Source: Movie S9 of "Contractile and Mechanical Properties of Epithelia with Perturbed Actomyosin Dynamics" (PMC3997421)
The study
The authors alter actin or myosin activity in the amnioserosa, the extra-embryonic epithelium that fills the dorsal gap of the Drosophila embryo and contracts during dorsal closure. They combine live imaging, laser cuts and photobleaching to study how the cytoskeleton relates to cell contraction and tissue mechanics.

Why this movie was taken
It is one of a set of movies comparing the cytoskeleton in wild type and perturbed living embryos. Here a constitutively active Myosin Light Chain Kinase (ctMLCK), intended to raise Myosin phosphorylation, is expressed in the amnioserosa with a GAL4 driver. The embryo carries sGMCA, the actin-binding domain of Moesin fused to GFP, which reports F-actin (shown in grey; brighter means more reporter). No laser cut is described for this movie. Single panel; the black corners lie outside the imaged field. Frames are 10 s apart, with a printed clock from 0 to 590 s. Scale bar 20 µm. The exact stage, orientation and z-projection are not stated for this movie.

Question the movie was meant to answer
Where is F-actin in amnioserosa cells expressing active MLCK, and how does its distribution change over time?

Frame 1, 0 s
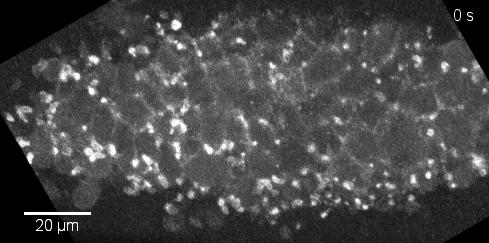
The amnioserosa is a sheet of large, flat cells joined by adherens junctions. In wild type, these cells carry F-actin in a cortical belt at their borders and in a medial mesh beneath the apical membrane. Myosin II pulls on both, and in wild-type embryos medial myosin pulses with periods of about 1.5–6 min (PMC4656187) make the apical surface fluctuate and gradually shrink, helping to draw the flanking epidermis over the dorsal gap. Active MLCK should phosphorylate the myosin regulatory light chain without the usual upstream control, so the movie asks how F-actin is arranged when the motor is driven hard.

Already at 0 s, the cells hold much of their reporter-labelled F-actin in compact bodies about 1–3 µm across. These sit singly or in clusters, many along cell borders and most densely toward the edges of the visible sheet, and some look hollow. The junctional belts are faint and broken, and most apical surfaces show only a dim haze. Other work describes active-MLCK amnioserosa as having more numerous, denser actin foci in an intact tissue (PMC4718732), so many bodies are probably exaggerated contractile foci, and a faint belt need not mean lost adhesion. The hollow ones could instead be actin-coated blebs, membrane folds or vesicles. One frame cannot separate these or show pulsing, and myosin is not labelled. The sheet's outline may be where the dome leaves the imaged depth rather than its border with the epidermis.

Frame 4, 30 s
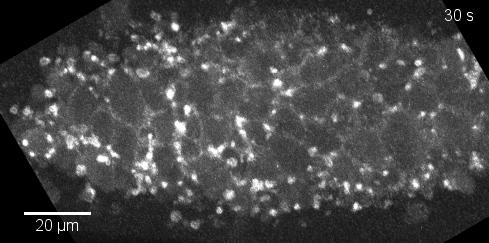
The amnioserosa is probably blebbing, with high myosin-driven tension repeatedly parting membrane from cortex and actin then pulling the bulges back. The clearest case is at the tissue's lower left edge: a dim, rounded protrusion about 8 µm across swells slightly by 10 s, has a brighter F-actin rim and is smaller at 20 s, and is a compact bright body of about 4 µm at 30 s. At the opposite end of the same margin, a new dim disc has appeared by 30 s.

Blebs in cultured cells follow this order: they expand for about 10–30 s, rebuild an actin cortex, then retract over 1–2 min (PMC4632591). The order matches, but these bulges are nearly as wide as an amnioserosa cell and this one compacts within about 20 s, faster than that. The hollow bodies may be late-stage blebs, although a whole cell apex bulging up, or movement through focus, could mimic part of the sequence.

Other bodies regroup within 10–20 s, including a chain that forms along one cell border, while thin junctional belts persist between them. The tissue shows no clear net contraction.

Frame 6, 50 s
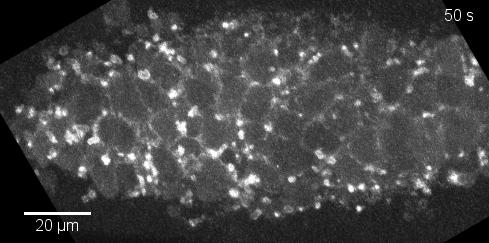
The cells keep remodelling their F-actin within tens of seconds, and a second protrusion now supports the bleb reading. At the lower margin's right end, a dim rounded bulge about 8 µm wide, present at 30 s, gains a bright F-actin body at its inner side by 40 s. By 50 s that body is larger and the dim dome beside it has shrunk, though it has not gone. This again fits cortex rebuilding followed by myosin-driven retraction, here starting at the bulge's tissue-facing side. A fainter disc just outside the margin breaks into small, dim pieces, which could be collapse or loss of focus.

Within the sheet, one left-hand cell builds a thick F-actin band along its upper-left border, while neighbouring bodies reorganise into looped shapes and then a tight cluster. A nearby beaded string breaks into separate bodies. Actin is probably moving between border and bodies, though this reporter cannot distinguish transport from new assembly. Several other cell outlines also sharpen, so a slight focus change may contribute. The tissue still shows no clear net contraction.

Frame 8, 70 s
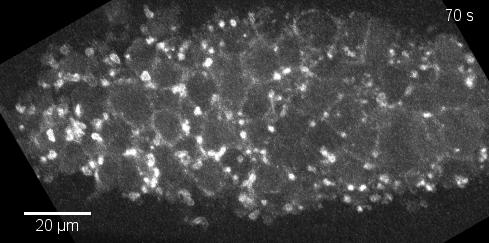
Neighbouring cells are now changing apical area in opposite directions, the first hint of pulse-like behaviour despite the disrupted cortex. The left-hand cell that built a thick F-actin band loses it within 20 s: the band breaks up by 60 s and leaves compact bodies at 70 s, while the cell's clear apical area narrows. The cell above it broadens to about 12 µm and gains a new, fainter band along its upper border between 60 and 70 s. The cell to the right becomes rounder, with a more continuous outline.

The first cell is probably contracting and stretching its neighbour, with border actin being assembled and dismantled quickly, but 20 s is too short to show a cycle.

A rounded outline of similar size also emerges at the upper margin. It could be a cell bulging out or simply coming into focus, and such a shift could also exaggerate the area changes. Clusters along the lower cell borders persist, though their shapes change, and the whole tissue shows no clear net contraction.

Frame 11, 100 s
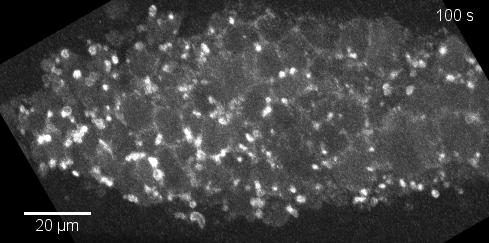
The cells are moving their strongest F-actin from one stretch of border to another, and one apical area now reverses direction. The left-hand cell that had widened to about 12 µm keeps that width at 80 s, then narrows to roughly 10–11 µm by 90–100 s. Meanwhile its upper band fades and a patchy band forms along its left border. This strengthens the pulse reading, although one reversal does not establish a rhythm.

Below it, a chain of bodies condenses into a thick bar and two compact bodies, one hollow at 90 s, probably by coalescing or retracting. Nearby, a compact body gives way to a fibrous streak by 100 s, possibly a bundle or membrane fold pulled taut.

At the lower margin, a dim bulge about 8 µm across is evident by 90–100 s, probably a newly inflated bleb. A crescent just outside the margin instead persists and brightens, so not every protrusion retracts within 20 s. Net tissue contraction remains undetectable.

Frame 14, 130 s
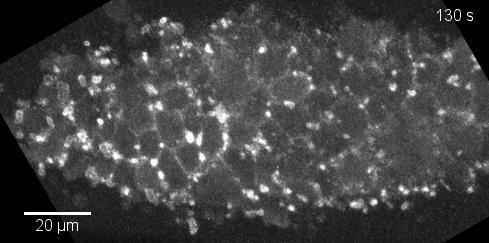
The cells are reassembling F-actin into continuous borders while their compact bodies continue to change form. Left of centre, a patch of actin at a cell vertex condenses by 120 s. By 130 s a curved band about 14 µm long runs from this node along the neighbouring border, where there had been only separate bodies and streaks. The high-MLCK cortex can therefore still build junctional bundles within 10–20 s, probably by local assembly or by actomyosin drawing existing filaments together. Small polygonal outlines, about 6–7 µm across, also sharpen nearby; because several do so together, a focus shift may contribute, so this does not establish apical constriction.

Elsewhere, the thick bar thins into separated bodies. The fibrous streak loosens at 110 s and gives way to a mottled, rounded body about 4 µm wide, suggesting that a membrane fold has opened rather than a stable bundle being held taut.

At the lower margin, the persistent crescent straightens into an upright, hollow body rather than compacting, and the dim bulge lasts about 30 s and only flattens. At the upper margin, a dim dome about 9–10 µm wide shrinks as mottled F-actin gathers inside it by 130 s. Bleb-like protrusions thus have variable lifetimes, and net tissue contraction remains undetectable.

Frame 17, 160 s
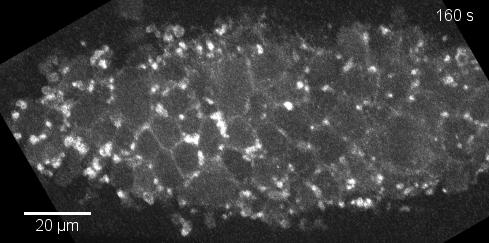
The cells are concentrating border F-actin into short, thick bars and also restoring thin junctional belts. Left of centre, the curved band consolidates by 140 s, then its lower part fades and breaks up, leaving a thick bar about 9 µm long running down from the vertex by 160 s. Beside it, two bodies fuse into a bar capping a small cell, which stays about 7 µm wide. Myosin is probably sweeping filaments together, but heavy local actin here does not produce an obvious loss of apical area.

Farther left, a polygonal cell turns from flat-topped to peaked as actin builds along its upper-left border. A body at its right corner gives way to a thin, straight junction, suggesting that a gathered cortex or membrane fold was pulled out under tension. This outline persists for 30 s while changing shape, so focus alone is an unlikely explanation.

At the upper margin, the dome that was gathering actin is a dense body about 3–4 µm across by 140–150 s and shrinks at 160 s, again fitting recoating followed by retraction. An adjacent dim dome still stands beside it. Net tissue contraction remains undetectable.

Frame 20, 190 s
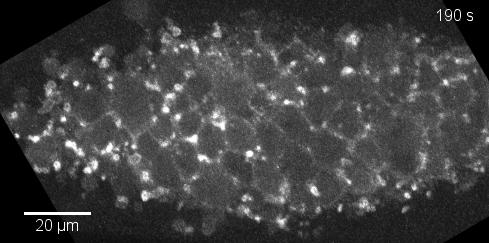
The cells are redeploying F-actin from compact bodies into thin, connected borders, while the thick bars fail to last. In the left-hand group, the peaked cell's actin arc becomes a Y-shaped vertex by 180 s. A border body above it elongates alongside fine streaks, and by 190 s a continuous zigzag belt links the two, probably junctional cortex pulled out under tension. The straight junction formed earlier at the peaked cell's right corner does the reverse, fading as bright bodies reappear there, so gathering and unfolding look reversible. Outlines also sharpen among cells farther right, so focus may contribute.

The thick central bar shortens into a compact cluster, implying temporary accumulation.

At the upper margin, an 8 µm dim bulge acquires strong F-actin by 170 s and is a body about 5 µm wide by 180–190 s, again fitting bleb retraction. The long-lived crescent at the lower margin finally compacts to about 2 µm by 180 s and then fades, roughly 80 s after it became distinct, so retraction there is much slower. A mottled patch below the peaked cell resolves into a hollow, actin-rimmed body that lasts at least 20 s, so a slower bleb or a vesicle remains possible. Net contraction remains undetectable.

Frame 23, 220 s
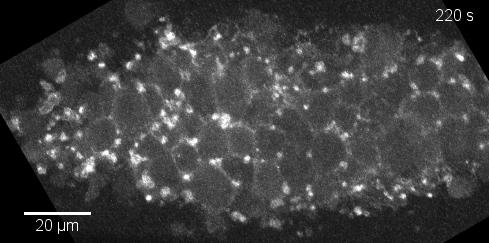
The cells are dismantling recently joined F-actin borders while some apical outlines become rounder. In the left-hand group, the zigzag belt breaks into puncta by 200 s and separate bodies by 210 s. The cell beneath it loses the corner that reached toward the Y-shaped vertex, where small bodies gather, and rounds up inside a thin belt by 220 s. Its base had spanned about 14 µm at 190 s, but across its middle the clear apex stays near 9–10 µm, so it changes shape more than it shrinks. The belt was transient. Several central cells also gain smoother outlines together, so a focus shift may contribute.

The hollow body below this group brightens, then collapses by 220 s into an irregular, dense body. This favours a slow bleb or membrane fold over a stable vesicle.

At the upper margin, the retracted body loosens into a cluster while a dim bulge about 10 µm wide becomes distinct beside it, where an earlier dome had compacted around 140–150 s; one site probably blebs repeatedly. Another dim bulge, about 8 µm wide, swells at the lower right margin and has not yet gained a bright rim. Net contraction remains undetectable.

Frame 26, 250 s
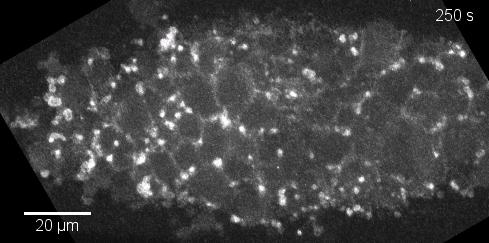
The sheet's margin keeps producing bleb-like bulges, and the lower-right one now goes through the full sequence: its dim dome fades as F-actin gathers beside it at 230 s, leaving compact bodies by 240–250 s. At the left margin a hollow, actin-rimmed body sharpens by 240 s, then becomes smaller and brighter, also fitting a recoated bleb being pulled in. The upper bulge instead persists at about 11 µm, gaining only mottled reporter and fine streaks along its right side; perhaps its new cortex is too sparse or poorly anchored to retract it.

In the left-hand group, the rounded cell's belt breaks down further and mottled bodies pile along its left border, and its clear apex now narrows from about 10 to 8 µm. It is probably constricting through a fragmented cortex, although bodies spreading over its edge would also reduce the clear area. A small bright body also appears inside the outline by 250 s.

Several central belts fade by 250 s while a cell above them sharpens, so tilt or focus may contribute alongside disassembly. The bright central vertex cluster remains, making it longer-lived than the bars around it. Net tissue contraction remains undetectable.

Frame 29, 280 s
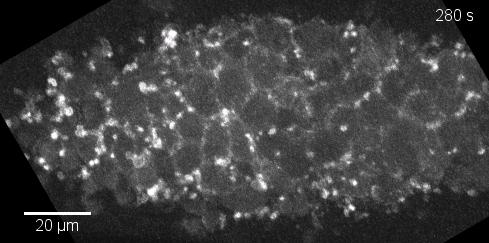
The cells are rebuilding F-actin borders from scattered bodies, and one compact body does the reverse of a retracting bleb. Beside the rounded left-hand cell, a bright clump opens by 270 s into a mottled, dimmer body about 5 µm across, with a partly hollow form by 280 s. Renewed bleb inflation beneath a gathered cortex, or unfolding membrane, could explain this, so compact bodies are not necessarily endpoints.

The rounded cell's mottled left border consolidates into an arc and joins a neighbouring body through a short branch by 280 s. Its clear apex stays near 7 µm, so constriction has probably slowed while its cortex reconnects. Farther right, separate bodies link into a beaded border as a nearby band shortens into a cluster. Many central outlines sharpen together, so focus probably contributes there.

The persistent upper bulge loses its distinct outline, leaving haze and streaks without a compact body; it may have flattened or left focus. Net contraction remains undetectable.

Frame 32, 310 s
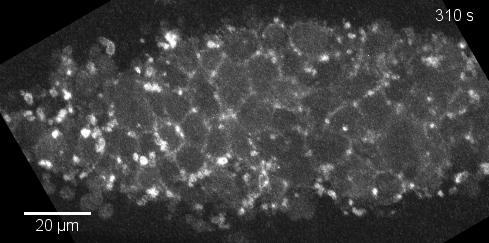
The cells show the bleb-like sequence at two sites, and the body that reopened at 280 s now closes. Below the left-hand group, this mottled 5 µm body resolves by 290 s into a sharp F-actin ring about 3 µm wide with a smaller one beside it. The larger ring then shrinks and fills in to a dense body of about 2 µm by 310 s. Reopening followed by shrinkage favours repeated inflation and myosin-driven retraction at one cortical site. At the lower right margin, a dim bulge about 8 µm wide gains a partial F-actin rim by 300 s and gives way to compact bodies by 310 s.

The rounded cell's reconnected arc fails, gathering into an elongated hollow body between clumps, so its apex can no longer be traced. To its right, a small cell becomes enclosed by a thick, nearly complete F-actin ring by 310 s, yet its apex stays about 8 µm wide. Right of centre, a beaded border becomes a thin, nearly continuous belt by 300 s and persists, probably junctional cortex under tension. Dim new bulges appear at the lower-left margin. Net contraction remains undetectable.

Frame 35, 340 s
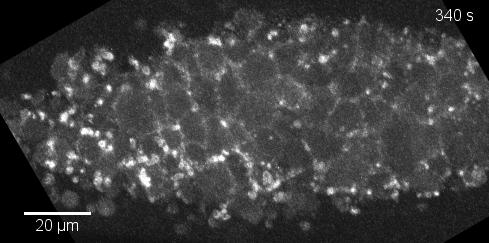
The cells rebuild one F-actin border as another breaks down, so loss of border actin remains local and reversible. Below centre, a beaded border extends into a continuous arch over a rounded cell by 330 s and persists at 340 s. The cell's clear apex, about 12 µm wide, becomes more distinct, so actin gathering here is not obviously shrinking it. The small left-hand cell inside the thick F-actin ring likewise keeps its apex at about 7–8 µm while the ring becomes beaded. Farther right, the long thin belt fragments by 320–330 s and is largely gone at 340 s; its persistence was brief. Several nearby outlines also fade, so focus may contribute.

Left of the arch, fine streaks beside a compact body become a bright band at 330 s and condense into a dense body about 6 µm long, probably as myosin draws filaments or folded membrane together.

At the lower-right margin, a dim bulge swells again where one gave way to compact bodies at 310 s, and gains a mottled F-actin coat by 340 s, fitting cortex rebuilding before retraction. A lower-left disc instead remains dim for 30 s, while another bulge emerges at the upper margin. Net contraction remains undetectable.

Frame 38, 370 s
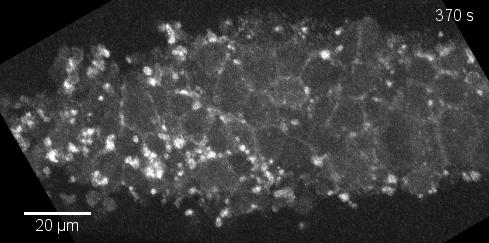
The cells keep reassembling junctional F-actin, and one apex narrows as they do. In the left-hand group, a broad cell about 12 µm wide gains a beaded belt along its left border from 350 s and a thin, straighter one on its right by 360-370 s, as its width falls to roughly 10 µm. The cell is probably being squeezed or stretched lengthwise by newly connected cortex. Beside it, actin condenses by 360 s into a thick arc capping a small cell, then flattens and thins by 370 s without vanishing.

The dense 6 µm body loosens at 360 s into a broader mottled cluster, which is a dense mass almost 10 µm long by 370 s, so a compact state can reopen and gather again. The arch to its right breaks into separate bodies.

At the lower right margin, the recoated bulge gives way to compact bodies, completing its probable retraction. The lower-left bulges stay dim but become smaller or divided. Many right-hand outlines sharpen together, so focus may contribute; net contraction remains undetectable.

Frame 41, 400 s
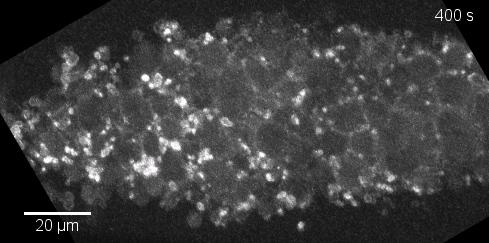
The cells are dismantling thin F-actin borders while compact bodies gather, and the newly connected cortex in the left-hand group again loses its actin within tens of seconds. The broad cell's right belt fades by 380 s as its lower border briefly appears; all are faint by 390 s, leaving puncta near its lower corners at 400 s, with no clear further narrowing. Central and right-hand outlines fade too, so focus probably contributes.

The flattened arc beside this cell condenses into a dense body by 390 s. Below, a fibrous streak shortens into an elongated body, and two neighbouring clusters pack together by 390 s into one about 8 µm wide. Myosin probably gathers filaments or folded membrane together here.

Along the lower-left margin, dim bulges broaden and others become distinct by 400 s, suggesting renewed blebbing, though a focal shift could reveal existing ones. Net contraction remains undetectable.

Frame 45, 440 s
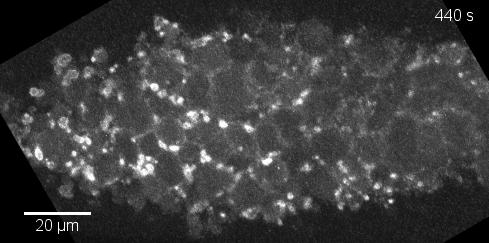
The cells are reconnecting F-actin borders around the lower-central apices while their dense clumps separate into hollow bodies. From 420 s a thin belt outlines a rounded cell there and meets its neighbour at a Y-shaped vertex; by 440 s it is a beaded, more polygonal border, so this junctional cortex has lasted at least 20 s. Just to the right, mottled, partly hollow bodies condense by 440 s into one dense bar, probably by myosin-driven gathering. A rounded outline farther right sharpens at 420 s but fades by 440 s, through disassembly or loss of focus.

The large packed cluster in the left-hand group, still 7–8 µm wide, now resolves into several actin-rimmed rings, so its members had gathered side by side rather than fused. A mottled mass at the upper-left margin likewise resolves into hollow bodies, fitting recoated blebs or vesicles. A small hollow body at the lower-left margin stays hollow from 410 to 440 s, which fits a vesicle or stable fold better than a retracting bleb.

At the lower margin, dim bulges gain a patchy F-actin coat by 440 s, suggesting cortex rebuilding, while a dim 10 µm bulge appears at the upper margin from 430 s. Net contraction remains undetectable.

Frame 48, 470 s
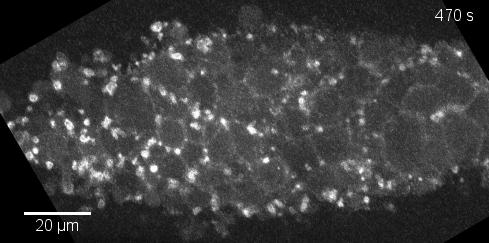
The cells are gathering junctional F-actin into thick beaded cortex while their largest clump comes apart. In the left-hand group, a thin strand running from a rounded cell condenses near that cell by 460 s and joins the bodies below, capping a smaller neighbour. This beaded arch persists at 470 s, yet the rounded cell's clear apex stays about 9 µm wide, so local accumulation again does not imply constriction. Beneath it, the packed cluster of rings is still about 7 µm wide at 450 s but splits into separate bodies of about 3–4 µm by 460 s. One of its rings fills in by 450 s and remains a dense body about 2–3 µm across, fitting retraction, while the others fade or move apart.

A cell at the lower left gains a thin belt at 450 s, but it collapses into mottled bodies by 460 s. The dense lower-central bar also shortens to one small body, probably through continued myosin-driven gathering.

Farther right, many outlines sharpen, partly from focus, but one border builds an especially strong band, suggesting local actin recruitment. The coated lower-margin bulges remain mottled rather than compact, while a separate dim bulge emerges at the upper margin. Net contraction remains undetectable.

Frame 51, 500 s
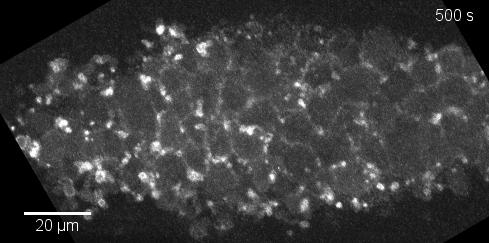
The cells are rebuilding thin junctional F-actin at the centre of the sheet, while some compact bodies waste away. Just right of the rounded cell, a straight belt appears at 480 s and persists. By 500 s it meets a thick bar along the base of a narrow neighbour, and a nearby compact body lengthens into a cap over the next cell, suggesting gathered cortex can be drawn back along borders. Outlines higher up sharpen too, so focus may contribute. The strong right-hand band breaks into a body and a faint arc.

At left, the dense 2 µm body that filled in at 450 s dims from 490 s and is nearly gone, and a neighbouring chain shrinks to puncta, probably through filament disassembly. The mottled mass below resolves into clumps and a 3 µm ring, while a marginal ring swells into a dim, two-lobed form, fitting renewed inflation.

The upper bulge breaks into specks without compacting; the lower bulges gain clearer actin rims. Net contraction remains undetectable.

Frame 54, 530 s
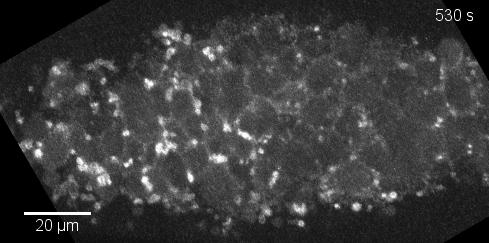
The cells are shifting cortical F-actin from thin belts into thick bars while building new borders elsewhere. The straight central belt fades after 510 s, so its persistence was brief, and the bar at its base shortens from about 7 to 6 µm as it thickens into a dense body. In the left-hand group, a junctional strand shortens toward a compact clump, which opens into a mottled, hollow form by 520 s and becomes an irregular cluster by 530 s. Myosin is probably drawing in filaments or folded membrane. Below, a bright ring loses its lumen and joins neighbours in a chain, though they may only be packed together.

Conversely, F-actin forms an arch over a small upper-left cell by 530 s, and puncta around a 15 µm cell at the lower right become a nearly complete beaded rim without obvious constriction.

At the upper right margin, a dim dome about 9 µm wide stands without a bright rim at 510–520 s, then narrows to 7–8 µm and gains a partial rim by 530 s, as in a bleb beginning to recoat. The coated lower-margin bulges give way to small bodies by 520 s, suggesting slow retraction, although focus loss is possible. Net contraction remains undetectable.

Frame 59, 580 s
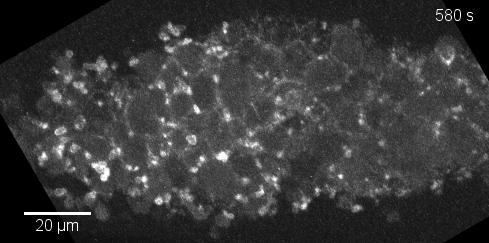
The cells keep assembling thin borders and gathering cortex into clumps, and one marginal bulge now recoats unevenly. At the upper right margin, the dim dome, about 7–8 µm wide, gains a strong F-actin crescent at its tissue-facing base by 540 s. That base thickens into a bright V by 580 s while the dome keeps only a thin rim and does not clearly shrink. If this is a bleb, actin recoats it mainly from its neck, although a contractile fold there could look similar.

In the left-hand group, a mottled chain about 12 µm long draws into a dense clump of 6–7 µm by 560–570 s, fitting myosin-driven gathering. Beside it, a dense cluster opens into a loop and then puncta. A small cell's thin belt lasts only 10–20 s before a larger cell above gains a curved border.

A central straight border lasts from 550 s to 580 s, becoming beaded. The beaded rim at the lower right and the upper-left arch both break up. New dim bulges appear along the lower margin. The upper margin at the right end is receding, but elsewhere the outline only fluctuates.

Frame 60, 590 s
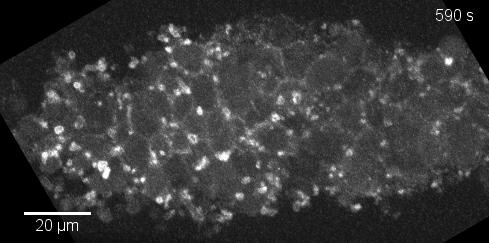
The cells end the movie still cycling F-actin between borders, clumps and bulges. At the upper right margin, the V at the bulge's base closes into one dense body about 2–3 µm across, while a faint dome remains beyond it. Contraction at the neck has therefore probably run ahead of dome retraction, so a contractile fold remains as plausible as recoating from the neck.

In the left-hand group, the larger cell's faint curved border straightens and brightens into an F-actin border roughly 10 µm long, as if pulled taut, and a mottled body appears beside it. A nearby hollow body rounds up and shortens, while an actin-rimmed ring near the lower-left margin dims, through coat disassembly or focus loss. Along the left margin, bright bodies line up on one edge of a newly distinct dim bulge, probably a fresh bleb.

The central border persists, still beaded. Over 590 s actin rearranged rapidly and locally. The middle of the sheet kept its width within about 3 µm, while the right-hand end narrowed from about 50 to 46 µm, mostly late, as its upper margin receded. That could be local contraction, loss of bulges or a change in imaged depth, so tissue-wide contraction is not established.

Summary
Amnioserosa cells normally pull on a junctional F-actin belt and a medial apical mesh with myosin II. Here active MLCK should keep myosin strongly engaged, and the F-actin repeatedly gathers into clumps, leaves borders and returns. From 0 s, much of it sits in compact or hollow bodies of about 1–3 µm, while junctional belts are faint and broken. Dim marginal bulges, 8–10 µm wide, gain F-actin and then give way to compact bodies (10–30 s, 30–60 s, 120–150 s, 220–250 s, 290–310 s), which fits bleb inflation, cortex rebuilding and myosin-driven retraction. Other bulges persist or flatten without compacting.

Within the sheet, cells assemble continuous borders (130, 190, 280 and 330–340 s) that usually break up within tens of seconds, although a central one lasts from 550 to 590 s, and a bright central vertex cluster lasts more than two minutes. One cell's clear apex narrowed from about 10 to 7–8 µm (220–260 s), but others gathered actin without obvious constriction. The middle of the sheet kept its width over 590 s. The right-hand end narrowed from about 50 to 46 µm, mostly late, for reasons the movie cannot resolve.

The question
The movie answers this partly. F-actin is concentrated in compact or ring-like bodies along cell borders and toward the edges of the visible sheet, with thin, discontinuous belts and little distinct medial mesh. Bright bodies cover about 4% of the sheet; in the study's wild-type sGMCA movie they cover about 0.1%, and F-actin lies in belts and a fine mesh. The embryos may differ in stage, so this is only an approximate control. The 0 s and 440 s frames show the bodies best; 130 s and 280 s show that borders can still form. The detailed pattern is largely reshuffled within about 60 s, yet the overall distribution remains similar at 590 s.

Faint F-actin belts do not mean torn junctions: E-cadherin outlines are continuous in the study's active-MLCK E-cadherin and myosin movie. Other work reports more numerous, denser actin foci in an intact tissue (PMC4718732), and myosin at junctions and in a persistent medial network (PMC12402285). What stays open is which bodies are contractile foci, blebs, membrane folds or vesicles, whether the wide bulges are whole cell apices, how far focus contributes, and whether filaments move or are newly assembled. Myosin phosphorylation is not reported here.

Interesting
1. Some sites bulge or reopen repeatedly: below the left-hand group (250–310 s), at the lower right margin (about 10–60, 200–250, 290–310 and 320–370 s) and at one upper-margin site (100–150 s, then 200–250 s). Membrane attachment may be weak there. I am moderately confident in the repetition, less so in blebbing. A small hollow body at the lower-left margin stays hollow for more than a minute after 410 s and may be a vesicle. A membrane marker with sGMCA in fast z-stacks, with and without acute ROCK or myosin inhibition, would test this; a fluid-phase tracer would identify vesicles.

2. At the upper right margin, a dome without a bright rim (510–520 s) gains F-actin at its base, which closes into a dense body (540–590 s) while a faint dome remains. Contraction may begin at the neck and could even pinch the bulge off. This is a single case, so confidence is low. Myosin and membrane imaging in 3D over a longer period would test it.

3. Local actin accumulation often fails to shrink the apex (150–160, 330–340 and 460–470 s). The clearest case is a cell enclosed by a thick ring, whose apex stays at 7–8 µm from 290 to 350 s. Force may be poorly coupled to junctions. Confidence is moderate for the observation, low for the cause. Combining E-cadherin and myosin imaging, cell-area tracking and junctional laser cuts against wild type would test it.

